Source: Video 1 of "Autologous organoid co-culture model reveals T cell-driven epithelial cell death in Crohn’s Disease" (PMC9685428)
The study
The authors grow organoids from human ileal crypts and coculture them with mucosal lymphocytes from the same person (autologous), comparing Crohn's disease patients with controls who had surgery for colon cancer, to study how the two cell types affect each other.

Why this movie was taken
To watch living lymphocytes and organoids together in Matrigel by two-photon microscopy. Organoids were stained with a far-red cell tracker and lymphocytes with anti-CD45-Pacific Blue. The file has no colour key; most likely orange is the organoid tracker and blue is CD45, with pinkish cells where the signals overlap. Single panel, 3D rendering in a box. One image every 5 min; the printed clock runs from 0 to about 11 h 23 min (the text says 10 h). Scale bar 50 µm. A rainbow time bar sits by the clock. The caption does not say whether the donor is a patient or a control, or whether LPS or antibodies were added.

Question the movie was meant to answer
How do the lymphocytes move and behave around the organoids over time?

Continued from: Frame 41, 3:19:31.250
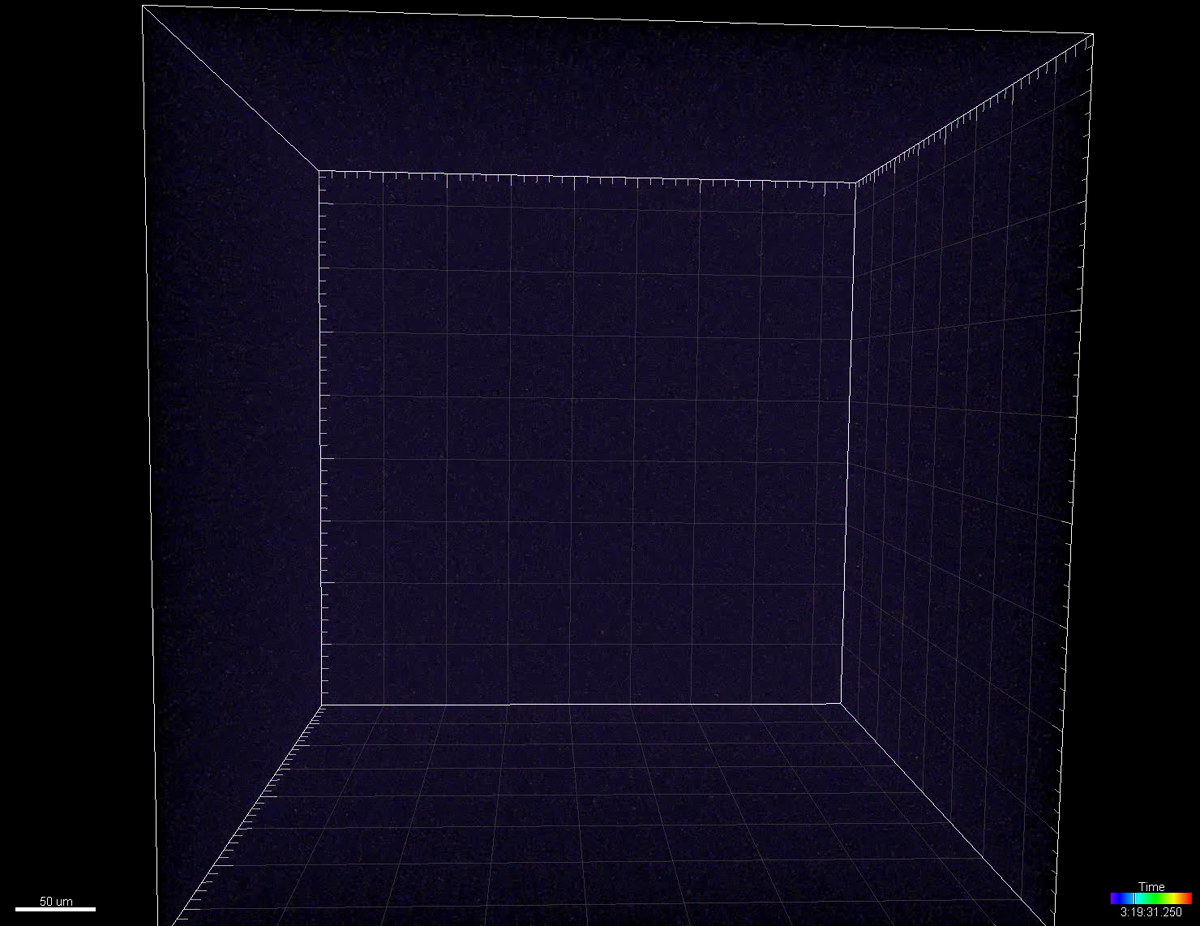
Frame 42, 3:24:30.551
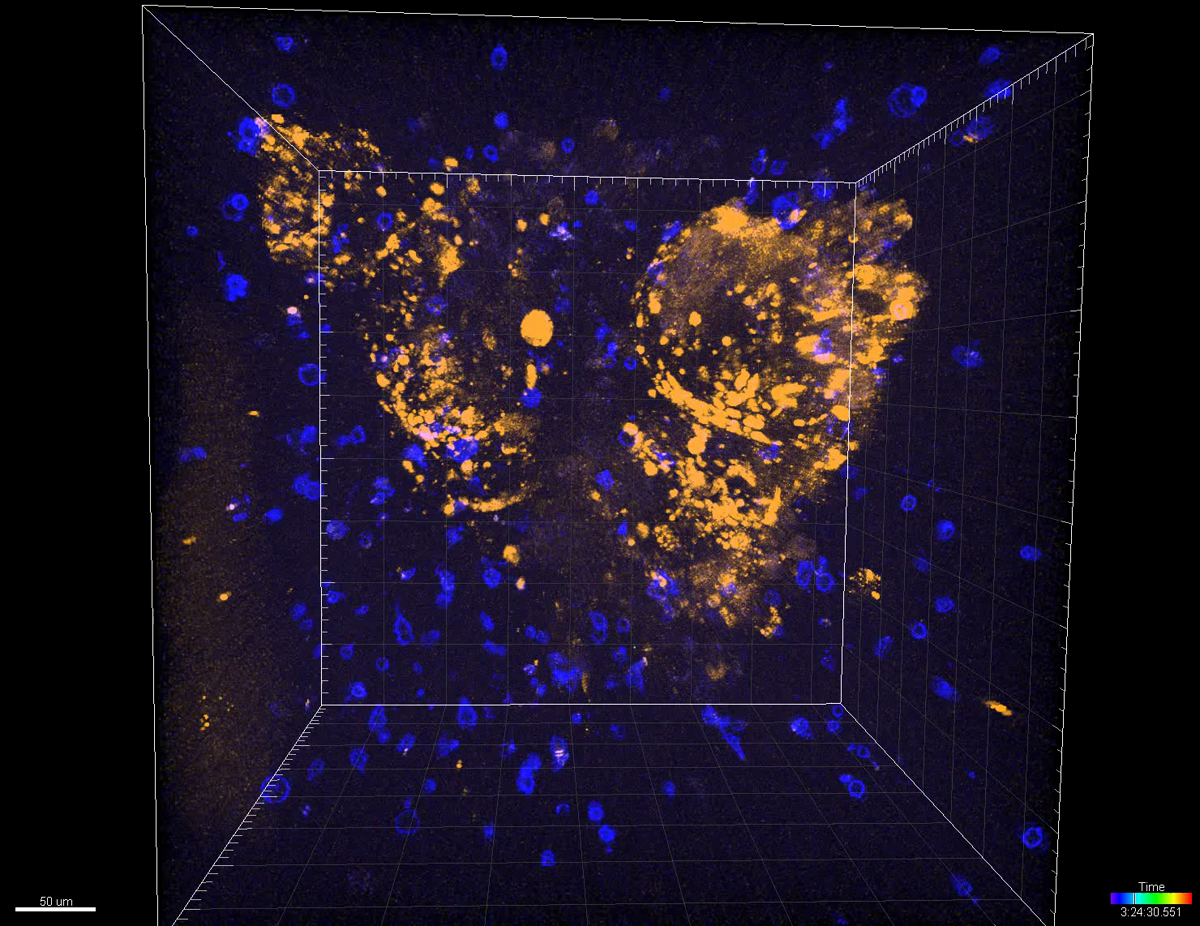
The organoids and lymphocytes return with both tracker and CD45 signals, so they did not die or lose their dyes during the blank; a lapse in illumination or detection remains the best explanation. The epithelial shells keep their familiar form, including the large organoid's curved wall of elongated tracker-positive cells and its ragged outer lobes, so no collapse occurred unseen.

The lymphocytes are still scattered as rings and irregular cells, which argues against a mass move onto the epithelium. CD45-positive cells again lie at the large organoid's upper rim, a CD45-only cell sits beneath the bright round body, and a small irregular double-positive cell occupies the upper gap. This fits continued local retention, but neighbours could have exchanged places unseen, so identities are only probable. Several CD45-only cells lie close together between the bright body and the large organoid; whether they touch or merely overlap in depth is unresolved. Speed cannot be measured across this interval.

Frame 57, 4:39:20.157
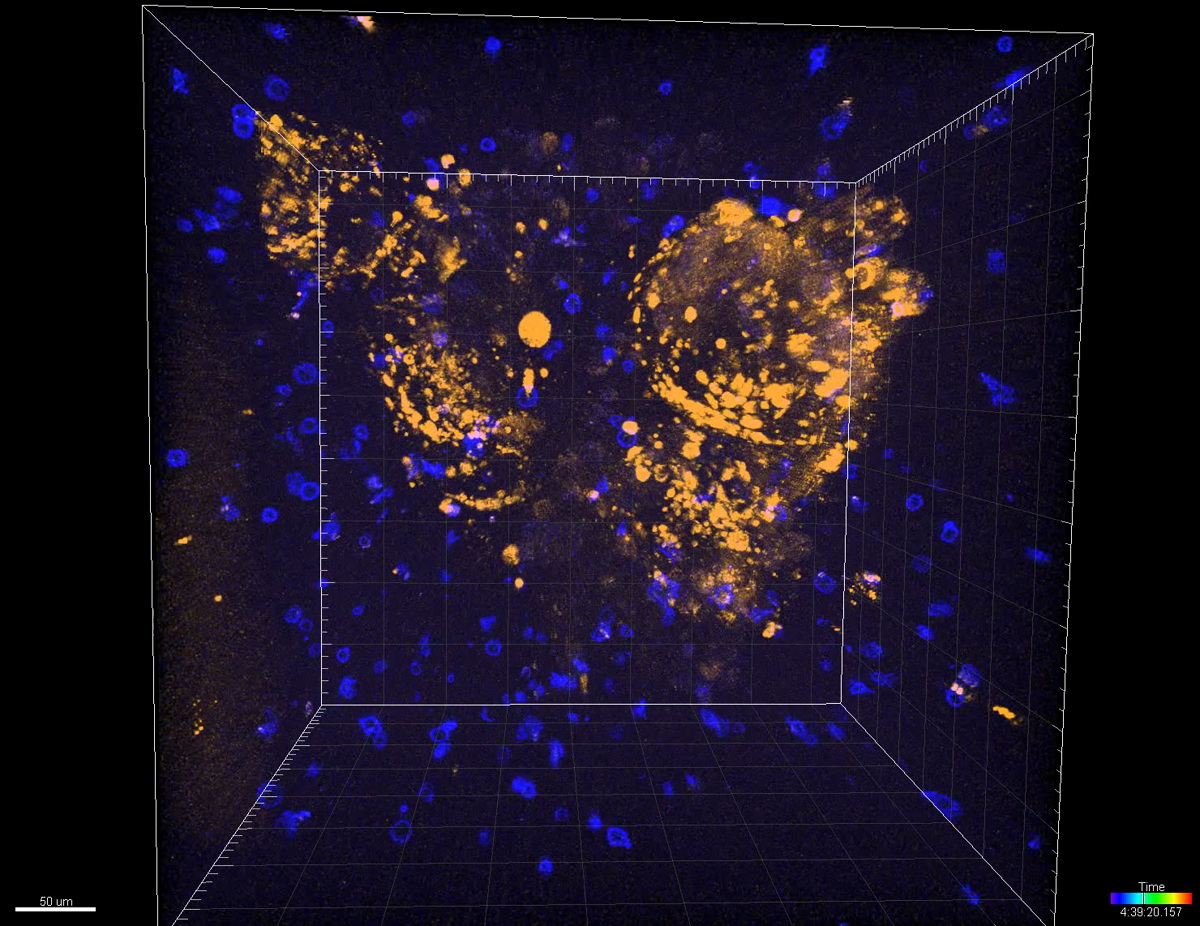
The leukocytes are split between cells that stay and cells that crawl. Below the organoids, about half of the CD45-positive sites are still occupied after 75 minutes, far more than chance, while the rest have been vacated. A CD45-positive cluster persists at the smaller organoid's lower end, changing outline, and another stays by the large organoid's ragged lower tip. This fits adhesion or confinement with some exchange, perhaps through integrins, but gives no proof of entry. A CD45-only cell also remains beneath the bright round body, ending as an open ring.

Beyond the large organoid, one leukocyte is hauling material. From about 4 h 10 min a CD45-positive cell comes up through the gel with bright tracker-positive spots mostly behind it, covering roughly 65 µm in 30 minutes, and passes the stationary elongated fragment, which stays as it was. At the end its spots overlap a CD45-ringed cell at that site. The load was therefore brought from elsewhere; debris stuck to the cell's rear, or taken up by a phagocyte, would both fit, and the movie cannot tell them apart.

The large organoid keeps its curved wall while its outer lobes change modestly; no lymphocyte-driven breach is evident.

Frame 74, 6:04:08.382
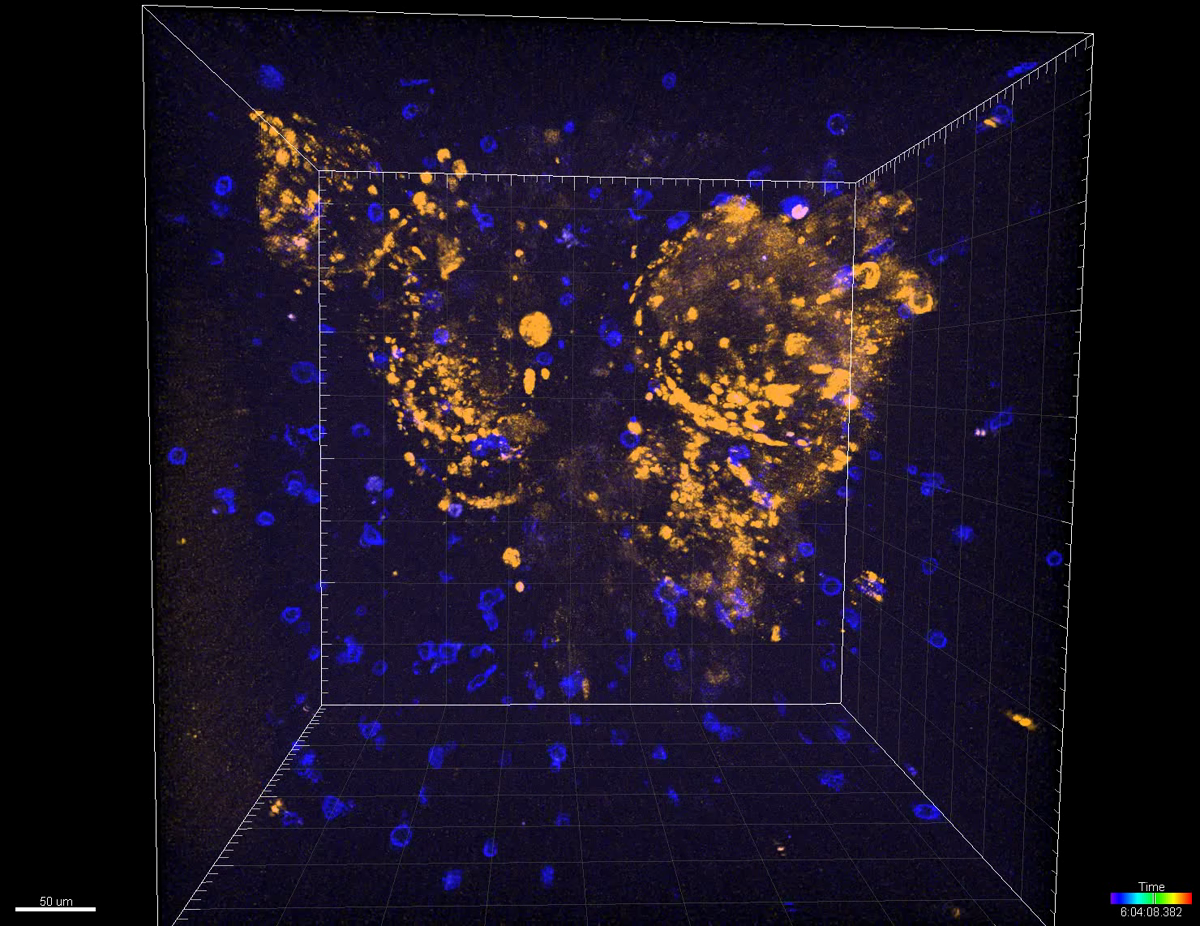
The leukocytes keep turning over in the gel, while organoid-associated sites stay occupied. The CD45-positive cluster at the smaller organoid's lower end repeatedly rounds and stretches, and the one at the large organoid's lower tip also persists, consistent with adhesive retention and continuing shape change. By contrast, the CD45-only cell beneath the bright round body is gone by about 5 h 15 min, after some five hours at one site, probably by crawling away or in depth; the pair in the gap nearby remains. Below the smaller organoid, several CD45-only cells end close together with irregular or elongated outlines, suggesting active crawling, but this could be a chance meeting.

The load-carrying cell beyond the large organoid moves off with its own tracker spots and leaves the elongated fragment untouched, so it shows transport rather than a failed attempt to take that fragment up. Double-positive cells later appear elsewhere in the lower gel, but 5–15 min gaps prevent linking them.

At the large organoid's upper rim, a tracker spot beside the CD45-positive cell dims by about 5 h 15 min and is bright again by 6 h, so it does not show steady uptake. The outer lobes' ring-like outlines, present on and off since about 1 h 45 min, fill in and reopen. Slow depth drift through the sample could produce such repeats without vacuolation, and the main wall holds.

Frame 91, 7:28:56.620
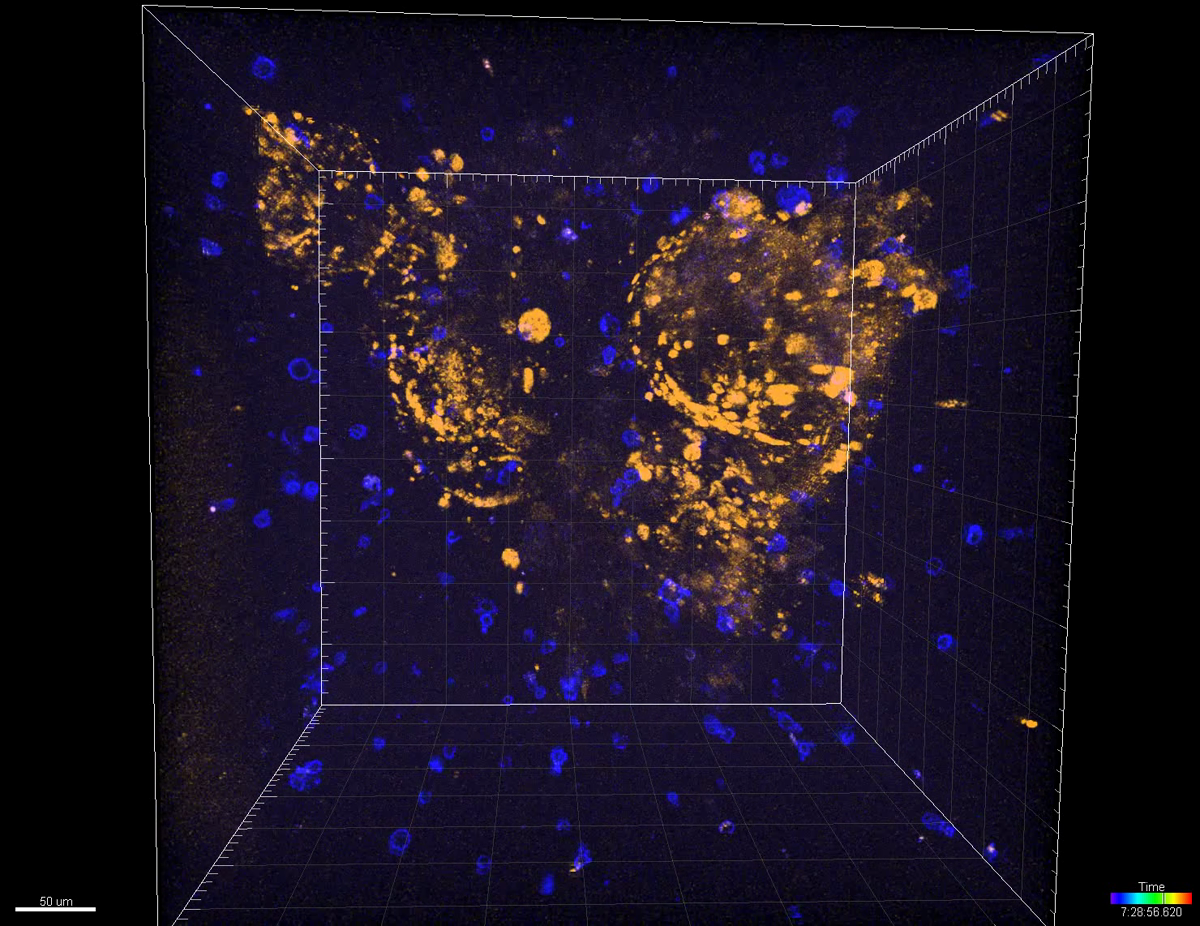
The leukocytes keep exchanging sites, and one sheds the tracker-positive load it was carrying. Beyond the large organoid, a CD45-positive cell arrives with a bright elongated load behind it at about 6 h 40 min and shifts with it; by 7 h 19 min the cell is stretched away with specks between it and the load, and from 7 h 24 min the load lies alone and stays put. The cell probably dragged surface-bound debris and crawled out of it; death with loss of CD45 is less likely, because the cell draws away first.

Long contacts also thin out: the CD45 cluster at the smaller organoid's lower end is down to one or two fainter cells, and the crowded cells below it have dispersed. This favours transient adhesion over lasting entry, although CD45 signal is fading generally, with about 130 detectable cells against about 220 at the start, so dim cells can be missed. Retention continues at the large organoid's lower tip and upper rim, and CD45-only cells lie along its flank facing the gap, one of them at a site occupied for hours.

At the upper rim, the tracker spot beside the CD45-positive cell dims by about 7 h 10 min and is bright again by the end. The outer lobes' open rings also fill again. Both repeat what they did before, so slow depth drift explains them better than uptake or vacuolation. The main epithelial wall holds.

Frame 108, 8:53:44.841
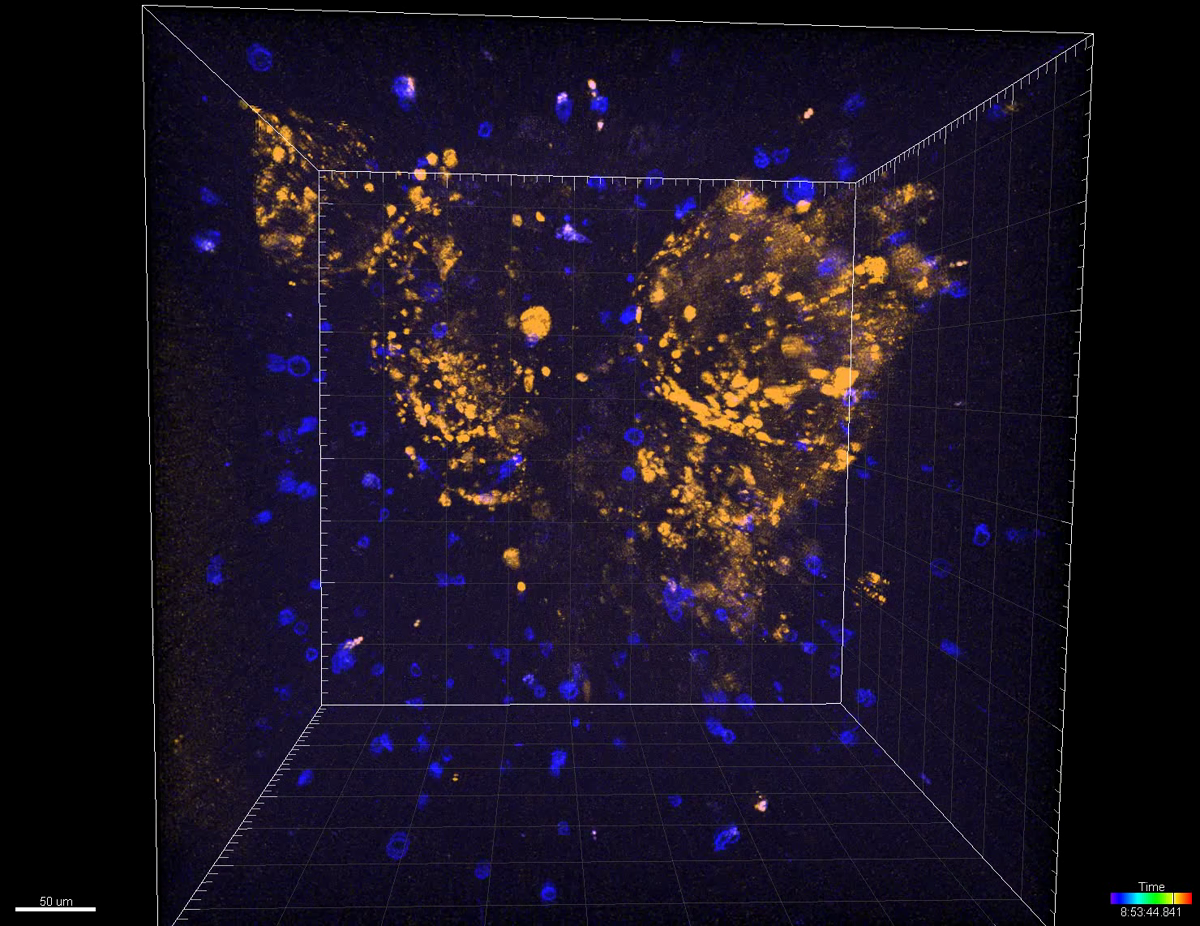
Leukocytes repeatedly carry and shed tracker-positive material, several at once. In the gel above the large organoid, a CD45-positive cell has such material beside it at about 8 h, overlaps it 10 min later, stretches away, and leaves it alone by 8 h 19 min. Near the gap-facing flank, a double-positive cell arrives at about 8 h 34 min, lingers for a quarter of an hour, and is replaced by a tracker spot without CD45 at 8 h 54 min. Other CD45-positive cells in the upper gel still travel with their loads. Debris clinging to the rear of crawling cells is a likely cause; where the cell simply vanishes, death with loss of CD45 would look similar. Two isolated fragments beyond the organoid fade, probably by dye loss, breakdown or movement in depth.

Retention continues at the upper rim, where a large CD45-positive cell keeps an adjoining tracker spot, and on the gap-facing flank, where a CD45-only ring stays at one site.

The double-positive cell in the upper gap shows its branches again, and the large organoid's outer-lobe ring opens and then fills. These changes recur together every two hours or so, which points to slow depth drift rather than extension of branches or swelling. The outer lobe's bright edge cell, by contrast, is gone by 8 h and does not come back in this interval, so it was probably shed. Both curved walls look patchier at the end, for which drift is again plausible, and no leukocyte attack is shown.

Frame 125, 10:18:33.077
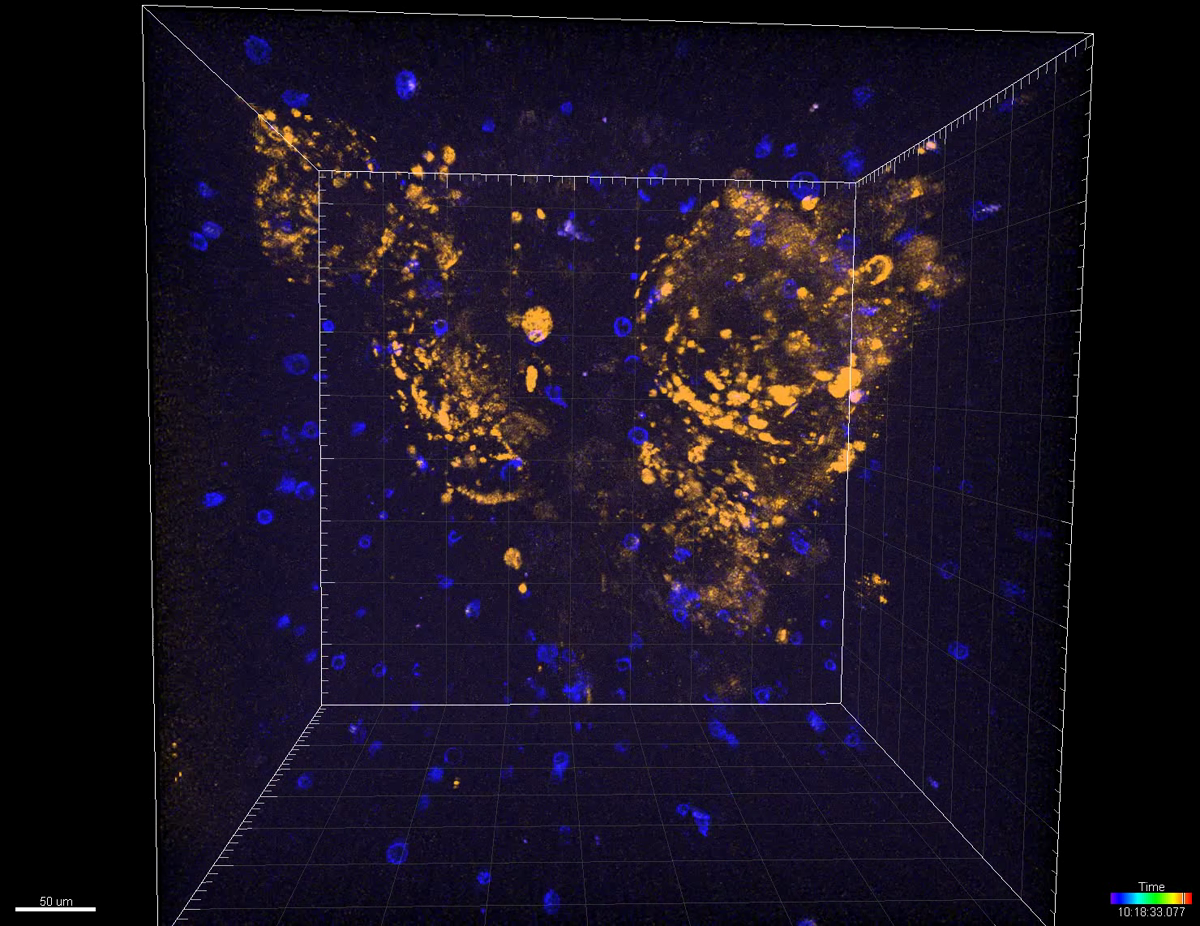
Leukocytes visit the organoid edge and leave again while a few stay. On the gap-facing flank, a CD45-only ring keeps the site it has held for hours; a CD45-only cell stretches beside it at about 9 h 24 min and others come and go, consistent with crawling and pausing. From about 10 h an elongated CD45-positive cell lies along the large organoid's curved wall facing the gap and shifts along it between frames. It may be crawling on the basal side of the epithelium, though its depth is unknown. A double-positive cell overlies the main wall at about 10 h 4 min and is gone 15 min later, so prolonged entry there is unlikely.

The large upper-rim cell and the branched upper-gap cell remain. A loaded CD45-positive cell in the upper gel now holds nearly the same site and keeps its tracker-positive load, so not every load is shed quickly. The spot left near the flank shrinks where it lies, perhaps through breakdown or dye loss, and several other free fragments disappear.

In the large organoid's outer lobe, a compact tracker-positive body becomes ring-like by about 9 h 40 min and is still open at 10 h 18 min. It opened and filled in the same way several times before, about 1 h 55 min apart, and the branched cell's outline comes and goes with the same period, so slow depth drift is a better explanation than a swelling vacuole or parting cells. The main walls hold.

